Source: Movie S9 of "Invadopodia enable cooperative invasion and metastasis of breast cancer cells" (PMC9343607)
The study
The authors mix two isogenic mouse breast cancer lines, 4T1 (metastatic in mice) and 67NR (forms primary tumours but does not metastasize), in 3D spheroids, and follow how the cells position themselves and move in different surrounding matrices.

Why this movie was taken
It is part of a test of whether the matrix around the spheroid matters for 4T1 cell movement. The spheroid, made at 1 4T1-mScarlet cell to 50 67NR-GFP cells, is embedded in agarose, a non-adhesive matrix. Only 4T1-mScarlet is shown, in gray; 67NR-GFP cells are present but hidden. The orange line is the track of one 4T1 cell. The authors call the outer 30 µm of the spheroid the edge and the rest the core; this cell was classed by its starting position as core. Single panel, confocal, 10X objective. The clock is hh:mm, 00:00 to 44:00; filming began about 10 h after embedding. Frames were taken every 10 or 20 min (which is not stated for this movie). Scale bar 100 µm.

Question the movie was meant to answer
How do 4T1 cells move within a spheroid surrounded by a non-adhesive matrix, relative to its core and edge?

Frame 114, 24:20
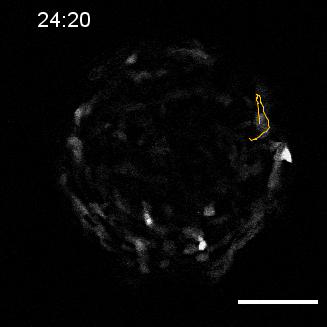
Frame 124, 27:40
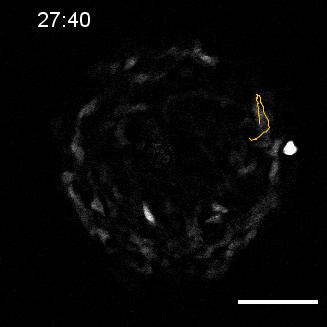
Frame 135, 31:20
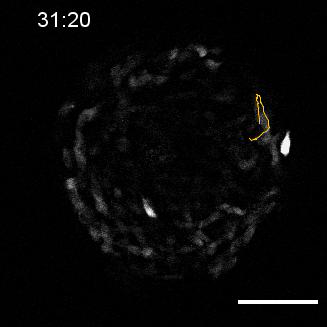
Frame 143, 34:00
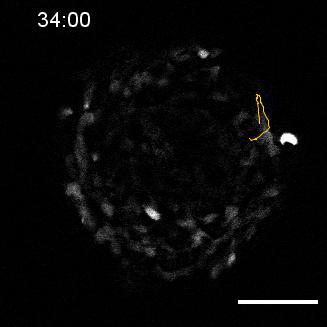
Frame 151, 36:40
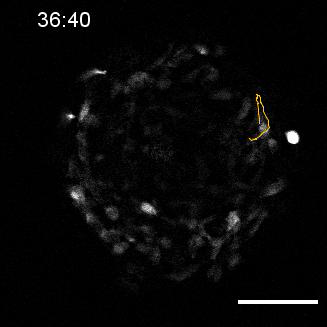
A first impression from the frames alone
A 4T1 cell works loose at the non-adhesive boundary and stays active but nearly stationary for over 12 h. Seen: from 24:20 the cell points outward, a dark gap separates it from the visible 4T1 rim by 27:40, and it then alternates between ball, spindle, crescent, ball and bean. It touches the rim strip again around 29:20-30:40 and 32:00-32:40, with little net travel. Established: agarose lacks integrin ligands. Inference: repeated polarisation with poor displacement looks like force generation without traction. It may be shedding of a metastatic cell into a non-adhesive space, a route other than invasion. Hidden 67NR cells could still tether it.

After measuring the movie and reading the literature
Boundary tumour cell separates, splits in two, fades
One bright tumour cell bulges off the edge of a cell ball in a non-sticky gel, is steadily apart from its visible neighbours for only about five hours, and then becomes two pieces that fade, so it does not stay active but stuck for over twelve hours as first read.

The tests that would decide this case, the 67NR-GFP channel and other z-planes at the gap, are not available; the test of displacement that could be run came out against the first reading.

In one spheroid, one bright 4T1 cell comes away from the visible 4T1 rim. At 24:20 it is attached and points outward; by 25:40 it is a separate object. For nine hours separation is intermittent, with contact at 32:40. Only from about 34:40 is it steadily apart, by 10-16 µm, less than a cell width, and part of that is the rim strip receding.

Its outline changes from ball to spindle to crescent. It moves a net 17.5 µm in about 14 h. That is not poor for this system: its radial mean squared displacement of 24 µm2 at 3 h and 52 µm2 at 6 h is above the 14 and 34 µm2 implied by the paper's average for edge 4T1 cells in agarose. At 10 h it is lower, 36 against about 66, as confinement would give. A bright interior cell moves and reshapes comparably. So force without traction is not supported.

The first reader missed the ending. The cell shrinks from 294 to 212 µm2, forms an hourglass at 39:20-39:40 and is two pieces at 40:00, 30 µm apart an hour later. Flux falls from 36,875 to 12,145 in 100 minutes, while the neighbouring rim holds steady. Equal halves suggest division, but dividing 4T1 cells in the 2D movie split faster and stay visible. Shrinkage and fading suggest death; blur and a fluctuating upper piece suggest leaving the section. None is excluded, and the claim that it stays active to the end fails.

One jump at 21:20 precedes the event and blocks tracing the cell further back.

No clear equivalent was seen by eye in 4 other spheroid movies, but automatic counts failed. The paper's Fig. 4a shows 67NR cells along the outer rim in agarose, so hidden neighbours may enclose this cell; that is inferred.

The paper does not mention detached cells in agarose and neither Fig. 4 nor Fig. S6 shows one. Spontaneous single-cell detachment without matrix is already filmed and counted in ovarian cancer organoids. This is at most one further, ambiguous case.

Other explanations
1. True shedding of a live cell into non-adhesive space (about 15%). For: gap deepens to near background. Against: contact at 32:40, sub-cell-width gap, hidden 67NR at such rims, one plane.
2. Polarised force without traction (about 8%). For: alternating outlines; low 10 h displacement. Against: 1-6 h radial displacement not reduced, interior cell similar, no force readout.
3. Ending = division (about 30%). For: equal peaks, 171 and 171, at 40:00. Against: in S10 at least 3 dividing 4T1 cells (by eye) round up, show bright daughters within about 10-20 min and daughters remain visible and spread; here the hourglass lasts at least 20 min, the roundest phase is about 3 h earlier, and both pieces fade. Three split candidates in S8 and S3 kept or regained flux, but those windows include neighbours and were not verified as divisions; the same scan found 0 events in S9, so it missed this split and is weak. S10 is 2D on gelatin.
4. Ending = death (about 40%). For: prior shrinkage by about 28%, fading nearly in place without neighbours dimming; a core object in S5 also breaks up and dims. Against: equal halves, no debris cloud or marker, upper peak rises again from 42 to 79.
5. Ending = leaving the section (about 30%). For: lower piece blurs, upper fluctuates, crescent could leave two arms. Against: pieces separate to 30 µm, beyond the earlier cell width.
6. Global drift or focus step during 24:20-44:00: no step seen.

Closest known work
PMC6137025 (opened): ovarian cancer organoids without matrix shed single cells and clusters spontaneously, with stalks, filmed and counted (OV90 n = 85, OVCAR3 n = 23). Same: single cell leaving a multicellular mass without adhesive matrix. Differs: ovarian lines, liquid medium. What is left as new: at most one ambiguous 4T1 case in agarose.
PMC10875056 (opened): MCF7 spheroids in agarose against collagen; cells cannot adhere to agarose and migrate away. Same contrast; no loose cell followed.
PMC11078555 (opened): breast spheroid escape into collagen and contractility; different matrix.
PMC5906457 (abstract only): amoeboid blebbing cancer cells on non-adherent substrates.
PMC7696818 (abstract only): 4T1 cells can undergo anoikis.

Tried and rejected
Automatic counts of outside cells: first missed the S9 cell, second gave many false hits; neither used. Automatic search for divisions found 0 in S9, 2 in S8, 1 in S3; it missed the S9 split, so not used as a count. Lower-right and rim control tracks were fragmentary or may hop. A bright object in S5 (collagen plus GM6001) stays nearly fixed over sampled frames 49-184: one object, identity not checked. A second outside object on the S9 left flank, about 31-37 h, shows a bridge to a rim cell near 36:00: too ambiguous. Side note: the 21:20 jump falls at the start of the return leg of the authors' orange track; by eye, not measured.

